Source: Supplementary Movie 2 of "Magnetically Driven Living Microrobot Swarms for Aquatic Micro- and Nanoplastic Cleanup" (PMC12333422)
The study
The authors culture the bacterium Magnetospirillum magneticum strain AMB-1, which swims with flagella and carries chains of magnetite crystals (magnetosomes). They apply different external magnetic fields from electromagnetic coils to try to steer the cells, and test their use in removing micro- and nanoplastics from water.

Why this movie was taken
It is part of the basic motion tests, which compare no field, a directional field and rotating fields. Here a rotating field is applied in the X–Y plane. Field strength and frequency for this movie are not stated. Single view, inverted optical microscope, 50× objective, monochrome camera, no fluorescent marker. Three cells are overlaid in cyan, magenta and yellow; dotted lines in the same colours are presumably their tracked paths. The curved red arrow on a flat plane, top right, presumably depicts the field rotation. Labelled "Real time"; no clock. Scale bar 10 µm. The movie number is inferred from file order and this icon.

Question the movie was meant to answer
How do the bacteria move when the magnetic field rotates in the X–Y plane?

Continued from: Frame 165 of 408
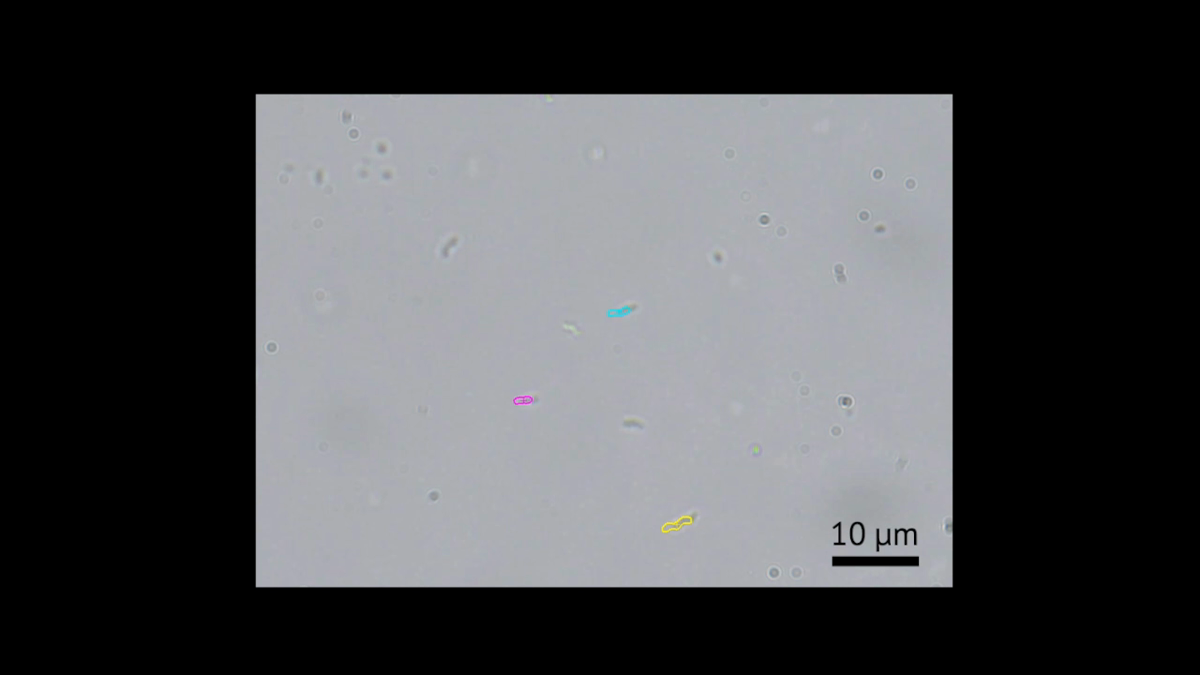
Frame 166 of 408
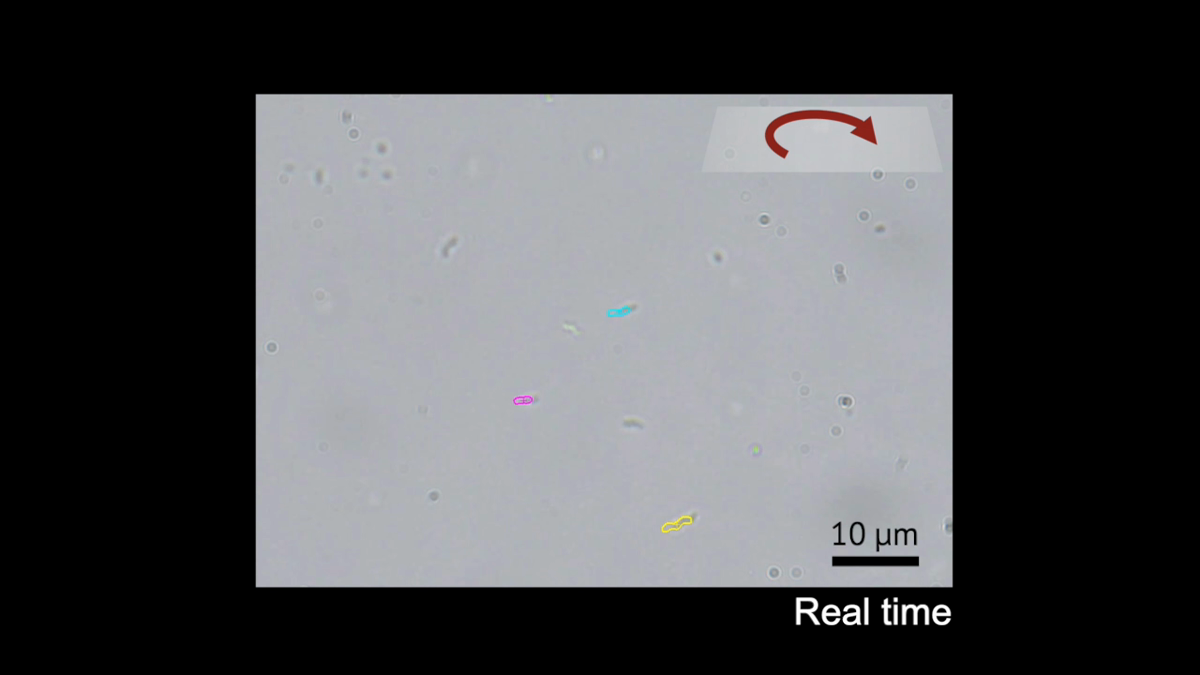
The bacteria still show no measurable swimming or turning, even though the field-rotation arrow and the "Real time" label have now appeared. All three tracked cells keep their positions and tilted axes, and the untracked rods and round bodies also stay in place. The labels indicate which treatment is being shown, but they are not evidence that torque has begun to act on the magnetosome chains. If the image was released only at this frame, a slowly turning cell would not yet have moved enough to detect.

The arrow suggests a clockwise rotation seen from above its drawn plane. That gives a prediction: cells following the field should all turn with the same handedness, whichever pole carries magnetic north, while stuck, dead or weakly magnetic cells should not. An inverted microscope may mirror the apparent direction, so a shared handedness matters more than a match to the arrow.

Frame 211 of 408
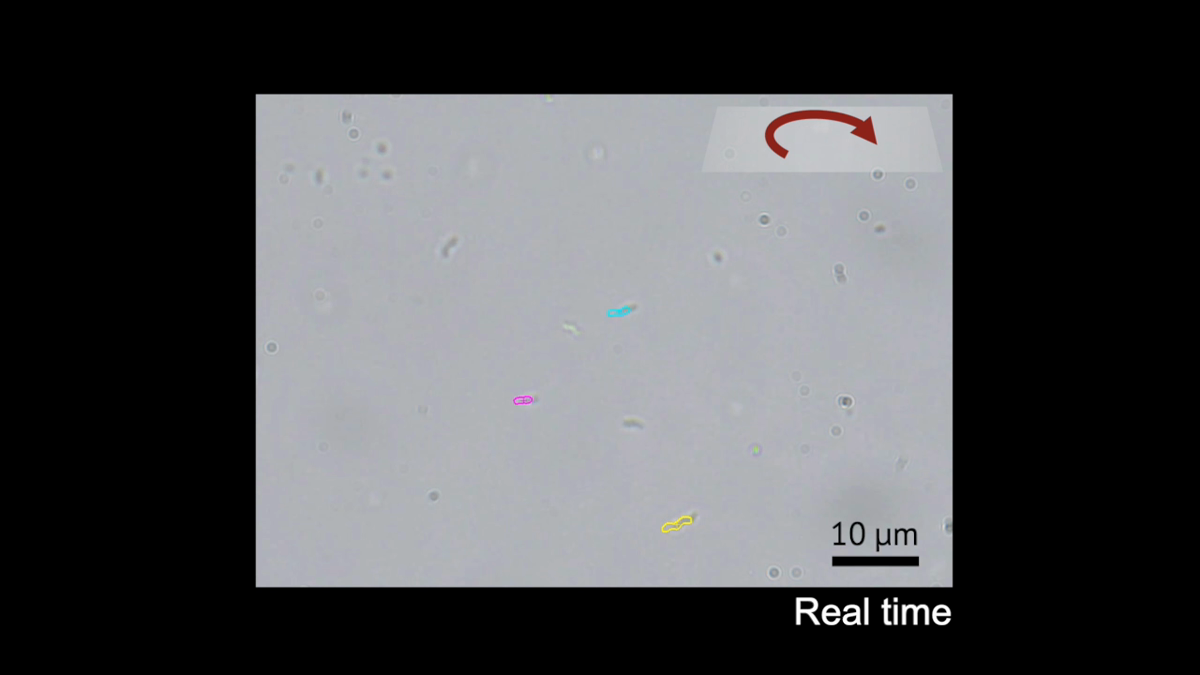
The bacteria still show no swimming or turning, now over 45 frames, with the field-rotation arrow displayed throughout. All three tracked cells keep their positions and tilted axes at every moment sampled, and those moments are unevenly spaced, so cells spinning in place and happening to return to the same angle each time are very unlikely.

At an assumed 30 frames per second this is about 1.5 s. In that time, thermal motion alone should move a free micrometre-sized body by about 1 µm along each axis and turn a free 3 µm rod by roughly 40°. Yet the untracked rods and round bodies, in and out of focus, have not shifted or changed their ring patterns. That makes a held opening image much the strongest reading, with universal attachment to the glass a poor alternative. My earlier suggestion that the image might have been released when the labels appeared is not supported, and magnetic torque and flagellar thrust remain untested.

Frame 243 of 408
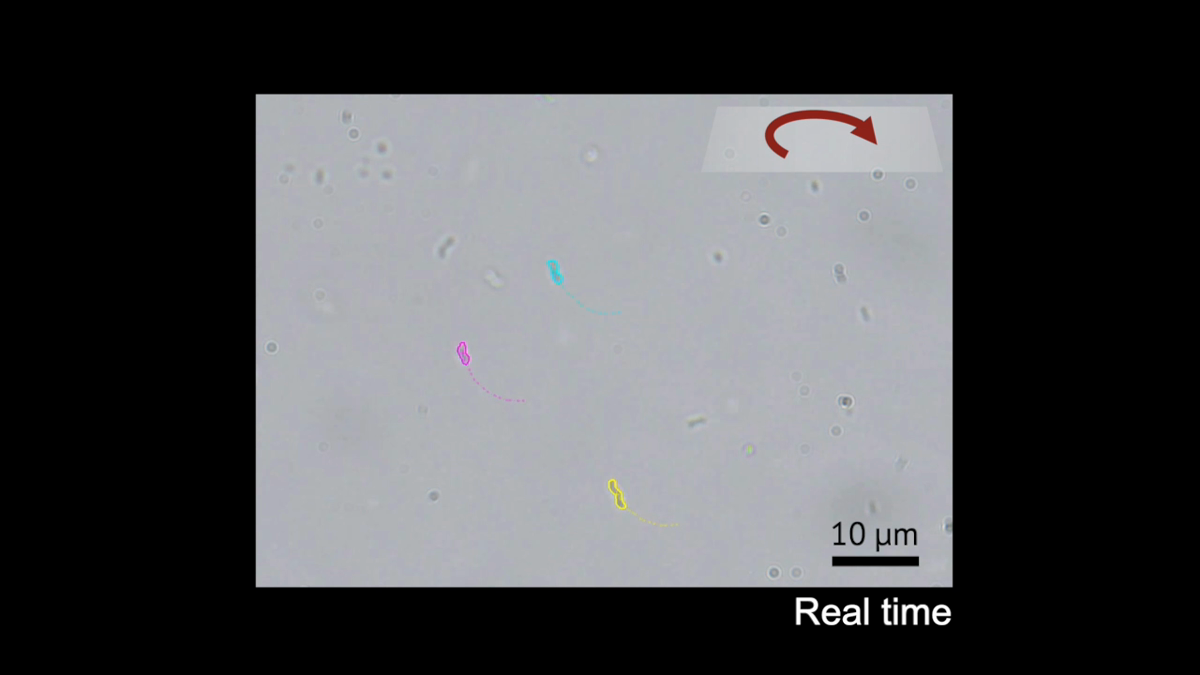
The bacteria are now swimming, and their headings turn together, as expected if flagella supply thrust while the rotating field twists the magnetosome chains. The three tracked cells hold still until about frame 230, then trace near-parallel arcs about 8 to 10 µm long. Their bodies stay roughly tangent to the path and turn about 75 to 85° clockwise, matching the arrow, so this is steered swimming and not spinning in place. At an assumed 30 frames per second they swim at roughly 21 to 25 µm/s and turn about 0.6 revolutions per second.

At least three untracked bodies on the arrow's side of the field follow similar arcs. Circling caused by a nearby surface could also bend paths, but would not explain the shared headings. Two swimmers do not join in: a pale rod beside the two faster tracked cells swims as fast as they do but bends far less, and a rod near the longest cell swims the opposite way, curving slightly counterclockwise. Both probably respond weakly to the field.

The opening was indeed held. However, many round bodies and some rods remain fixed now, so they are probably attached or dirt and were poor jitter controls.

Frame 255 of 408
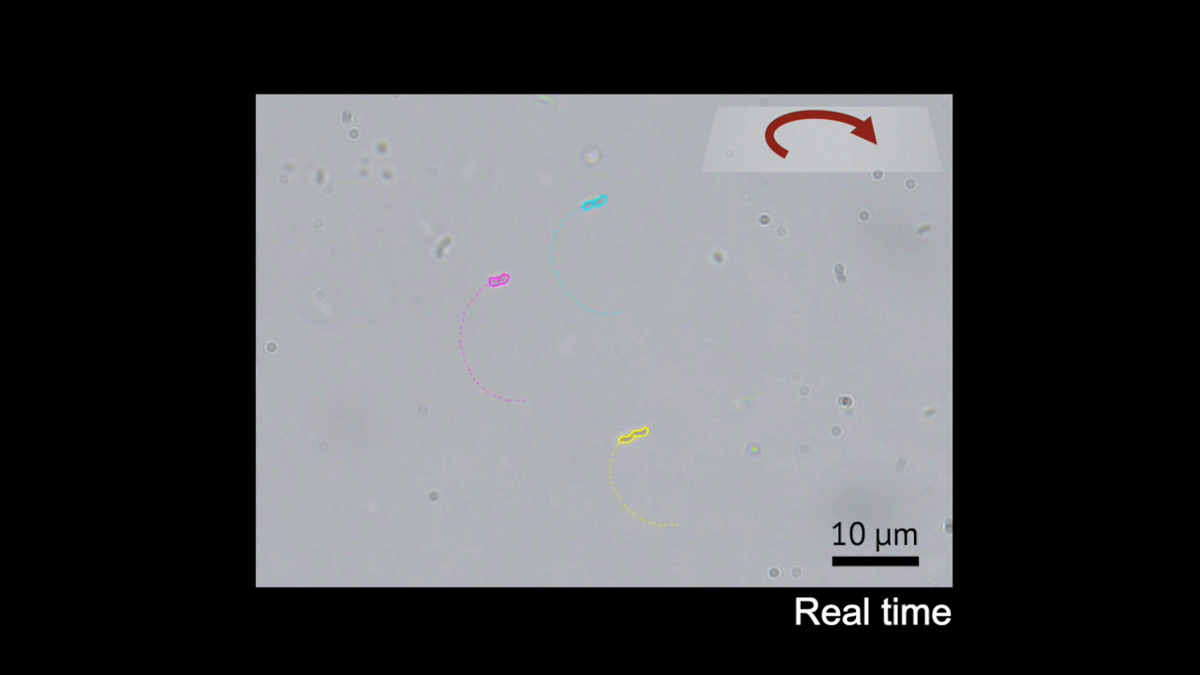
The bacteria keep swimming while the rotating field turns them, and the turning now looks locked to it. All three tracked cells rotate clockwise by about 90°, at a steady 7 to 8° per frame without stalls or backward swings, and end on nearly the same heading. At an assumed 30 frames per second that is about 0.6 revolutions per second, presumably the field frequency. Magnetic torque on the magnetosome chains is therefore probably outpacing viscous drag, below step-out.

Flagellar thrust then sets loop size, because radius equals speed divided by turning rate. The longest tracked cell covers about 8 µm and the other two about 10 to 11 µm, so it traces the tighter arc (roughly 5 versus 6 to 7 µm radius) at the same turning rate. Untracked cells extend the test: three on the arrow's side of the field turn at about the same rate, and the fastest of those measured, at over 30 µm/s, follows a wider arc of about 9 µm radius. Surface-induced circling would hardly synchronise separate cells this way.

The untracked rod swimming the opposite way goes on without turning clockwise and blurs, and the pale rod by the faster cells fades too, so both are probably leaving the focal plane.

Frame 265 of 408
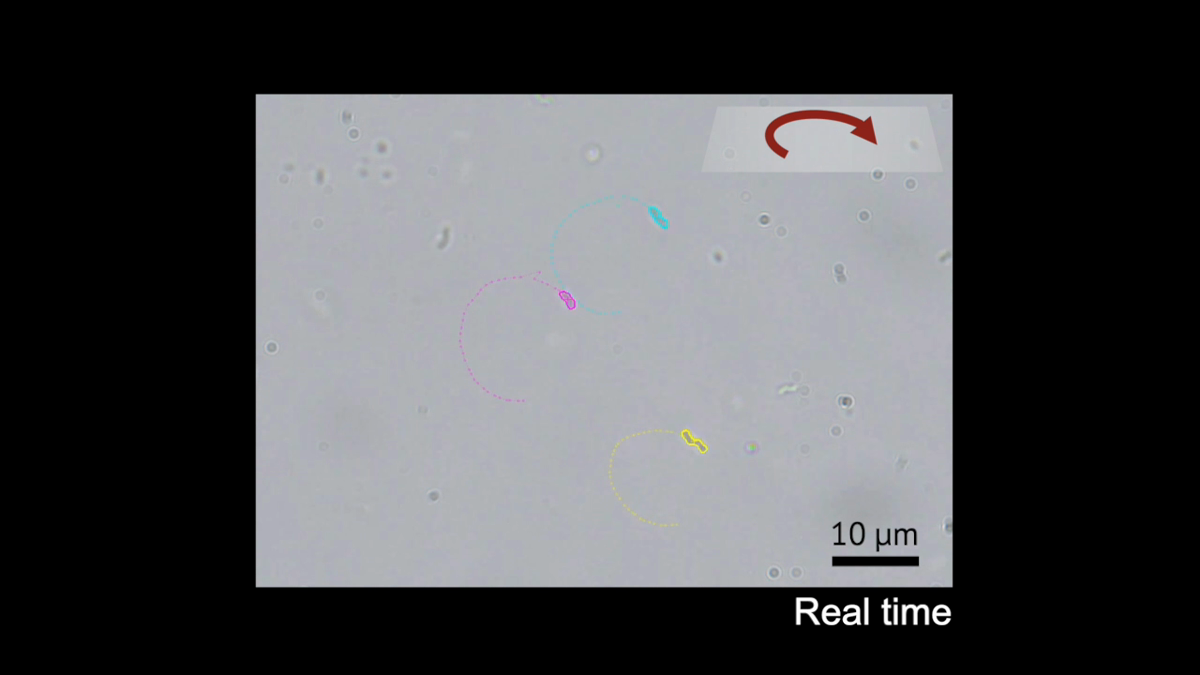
The three tracked bacteria stay locked to the rotating field while they swim. Each turns another 60 to 75° clockwise, passing over the top of its loop and heading back down, and has now turned roughly 220 to 240° since release. Each covers about 7 to 9 µm, or roughly 22 to 26 µm/s at the assumed 30 frames per second, so flagellar thrust hardly varies with heading. This fits a field that supplies torque without noticeable pull.

The longest cell is still slowest, and its loop is about 11 to 12 µm across against 14 µm for the others. It also ends perhaps 10° behind them, near the limit of these outlines. Rotational drag rises steeply with length, so a larger lag would make sense unless its magnetosome chain is proportionally stronger.

The kink in the middle cell's path is a tracking slip onto its neighbour's drawn path, not a flagellar reversal, as its body kept going smoothly. The rod that had been swimming the opposite way now reappears on the course it was following, pale and wavy, so it probably crossed the focal plane without leaving. It still swims forward at about 16 µm/s with little turning, so the response is not universal.

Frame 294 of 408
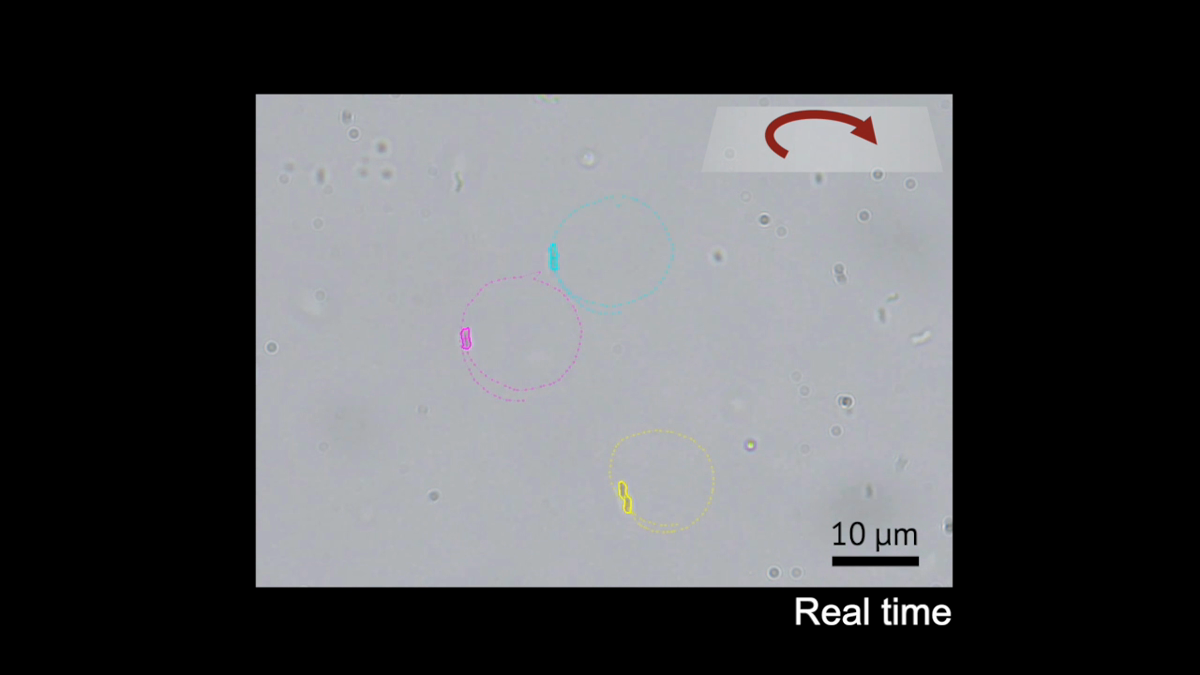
The tracked bacteria have now completed a full loop and begun a second, so steering by the rotating field lasts beyond one field cycle. Each turns another 210 to 220° clockwise at about 7.5° per frame, with no stall or backward swing. The longest cell stays roughly 10° behind the other two. Such a constant lag is expected below step-out, where magnetic torque on the magnetosome chain balances rotational drag; a slipping cell would fall progressively further behind.

The tracked cells are not special cases. An untracked cell under the arrow also completes a loop, about 12 µm across, on nearly the same heading as the two faster cells, and two faster untracked cells sweep wider loops in step with them at the edge of the field.

The two equally fast tracked cells keep almost the same separation, because matched flagellar speed and heading carry them in parallel even where their paths cross. Loops nearly close, missing by about 1 µm in differing directions, which argues against a shared flow or field pull.

The wavy rod swims about 17 µm almost straight meanwhile, and at least two slow rods creep forward at 6 to 9 µm/s without circling. These are motile but probably weakly magnetic, so the field steers only some swimmers.

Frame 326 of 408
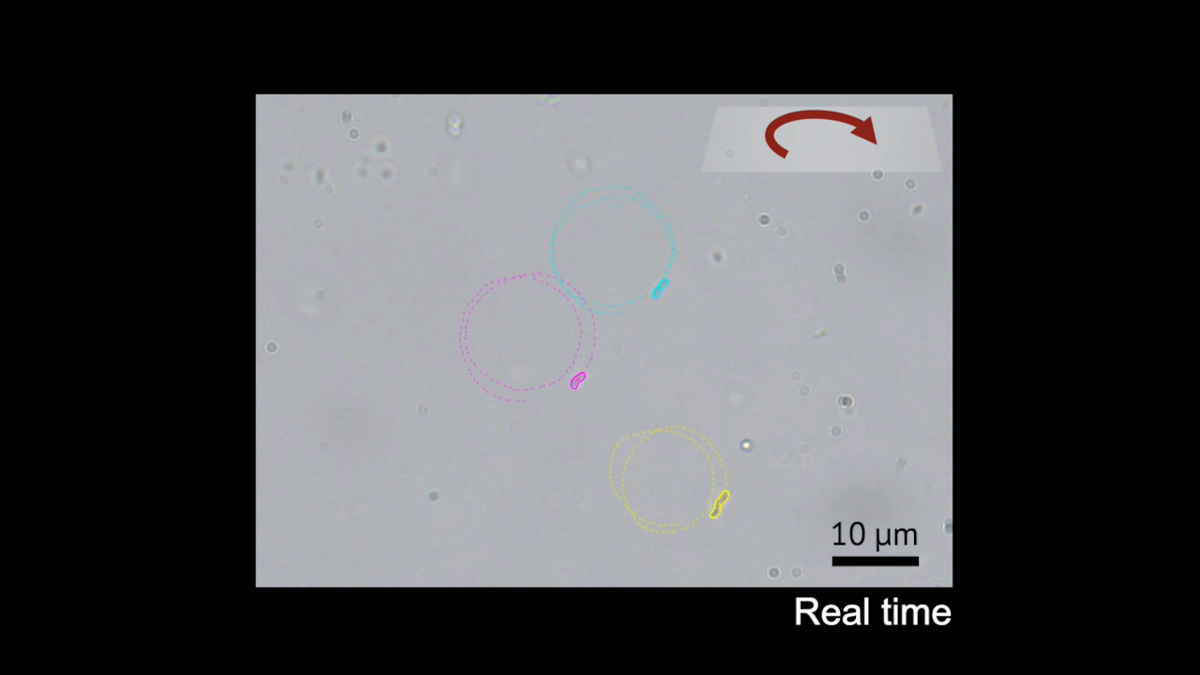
The bacteria stay locked to the rotating field through most of a second loop. Each tracked cell turns roughly another 215 to 230° clockwise, about 7° per frame and within measurement error of the earlier rate, and the longest still trails by about 10°. Speeds also hold, near 27 µm/s for the two faster cells and 22 to 23 µm/s for the longest at the assumed 30 frames per second, so magnetic torque keeps outpacing drag without slowing the flagella.

The second loops repeat the first in size but shift by about 0.7 to 1.5 µm, so the field sets heading, not position. Small fluctuations in thrust or heading are probably enough, since nothing returns a cell to its starting point. They have also changed the relative position of the two faster cells by about 1.5 µm over this interval.

A faint round body wanders about 1 µm without circling, which argues against swirling liquid. A slow untracked rod swims about 7 µm almost straight and defocuses, again consistent with weak magnetism.

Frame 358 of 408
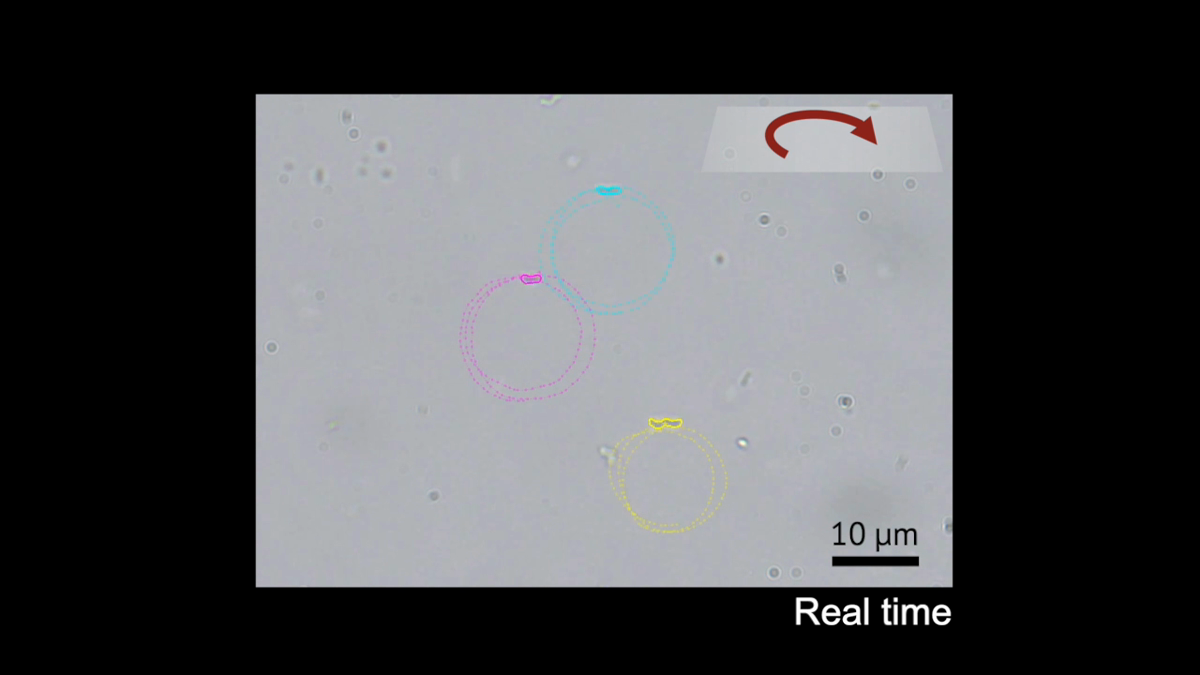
The bacteria stay locked to the field, now about two and a half turns since release. Each tracked cell turns a further 225 to 240° clockwise, still about 7° per frame and without a reversal, so magnetic torque continues to set heading while flagella set distance. The two faster cells swim roughly 28 to 31 µm and the longest about 25 µm, slightly more than before. Their new arcs lie about 1 µm from the earlier ones, shifted differently in each cell, as expected if small variations in propulsion or heading accumulate without any pull back to a fixed centre.

The longest cell still trails by about 10° over this interval, although single samples vary by several degrees. Its path direction lags as much as its body axis does, so the wavy outline is not the cause. The shortest tracked cell leads, as expected if drag rises with length while magnetic moment does not; in other work AMB-1 moment showed no obvious correlation with length (PMC3861366). Three cells cannot prove it.

A pale, defocused swimmer passes through the longest cell's loop at about 20 µm/s, nearly straight. A second runs straight along the edge of the field at about 25 µm/s. Untracked cells beyond it keep looping in step, so steered and unsteered swimmers share the field.

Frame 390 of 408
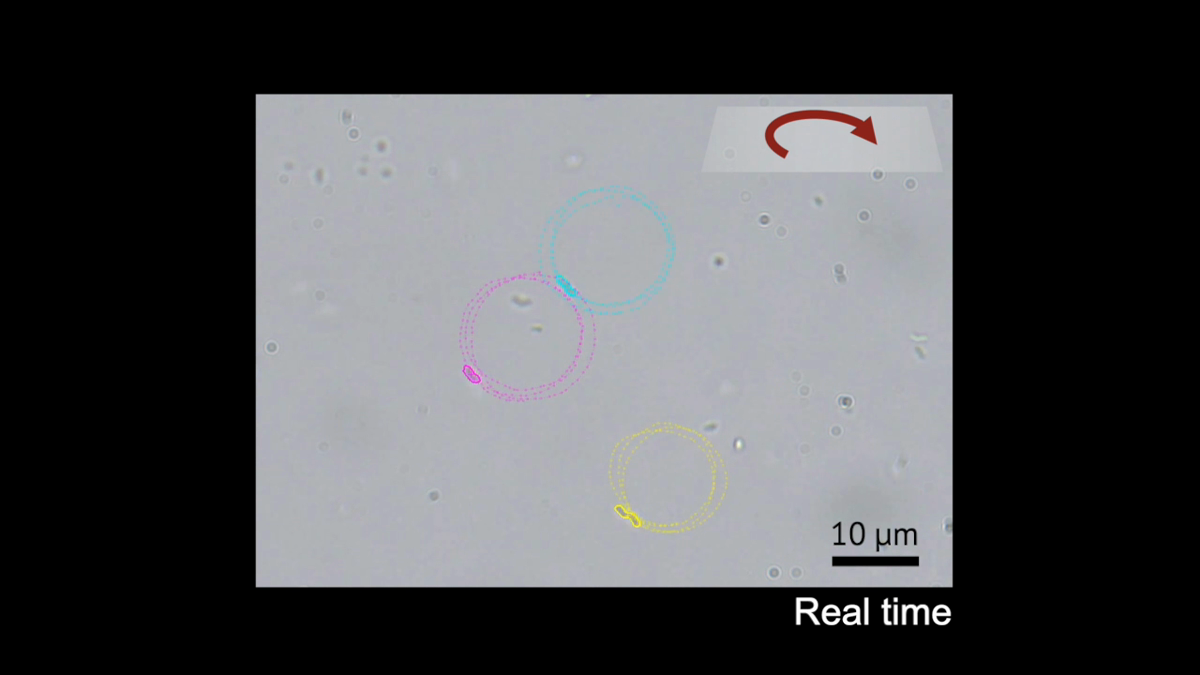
The tracked bacteria stay locked to the rotating field, now slightly more than three turns since release. Each turns another 215 to 230° clockwise, still about 7° per frame and without reversing, and the three bodies end nearly parallel. The faster cells swim roughly 28 µm and the longest about 23 µm, with new arcs mostly within 1 µm of the old ones, so flagellar thrust and magnetic steering are both sustained.

The pale swimmer crosses into a tracked loop at about 20 µm/s, first curving about 25° clockwise, then veering about 60° counterclockwise. If it shares the tracked cells' polarity, the sharp bend is toward the field's heading at that moment, as expected of a weakly magnetic cell slipping past step-out. One swing cannot exclude spontaneous reorientation. A second swimmer enters the same loop from the opposite side at about 25 µm/s, its heading wavering by only 30° or so, and the one along the edge goes on about 24 µm almost straight while the tracked cells turn more than half a circle. Neither is visibly steered.

A slow rod near the longest cell creeps about 7 µm. Its axis turns about 50° clockwise, but only after turning a similar amount the other way in the previous interval, so it rocks without following the field.

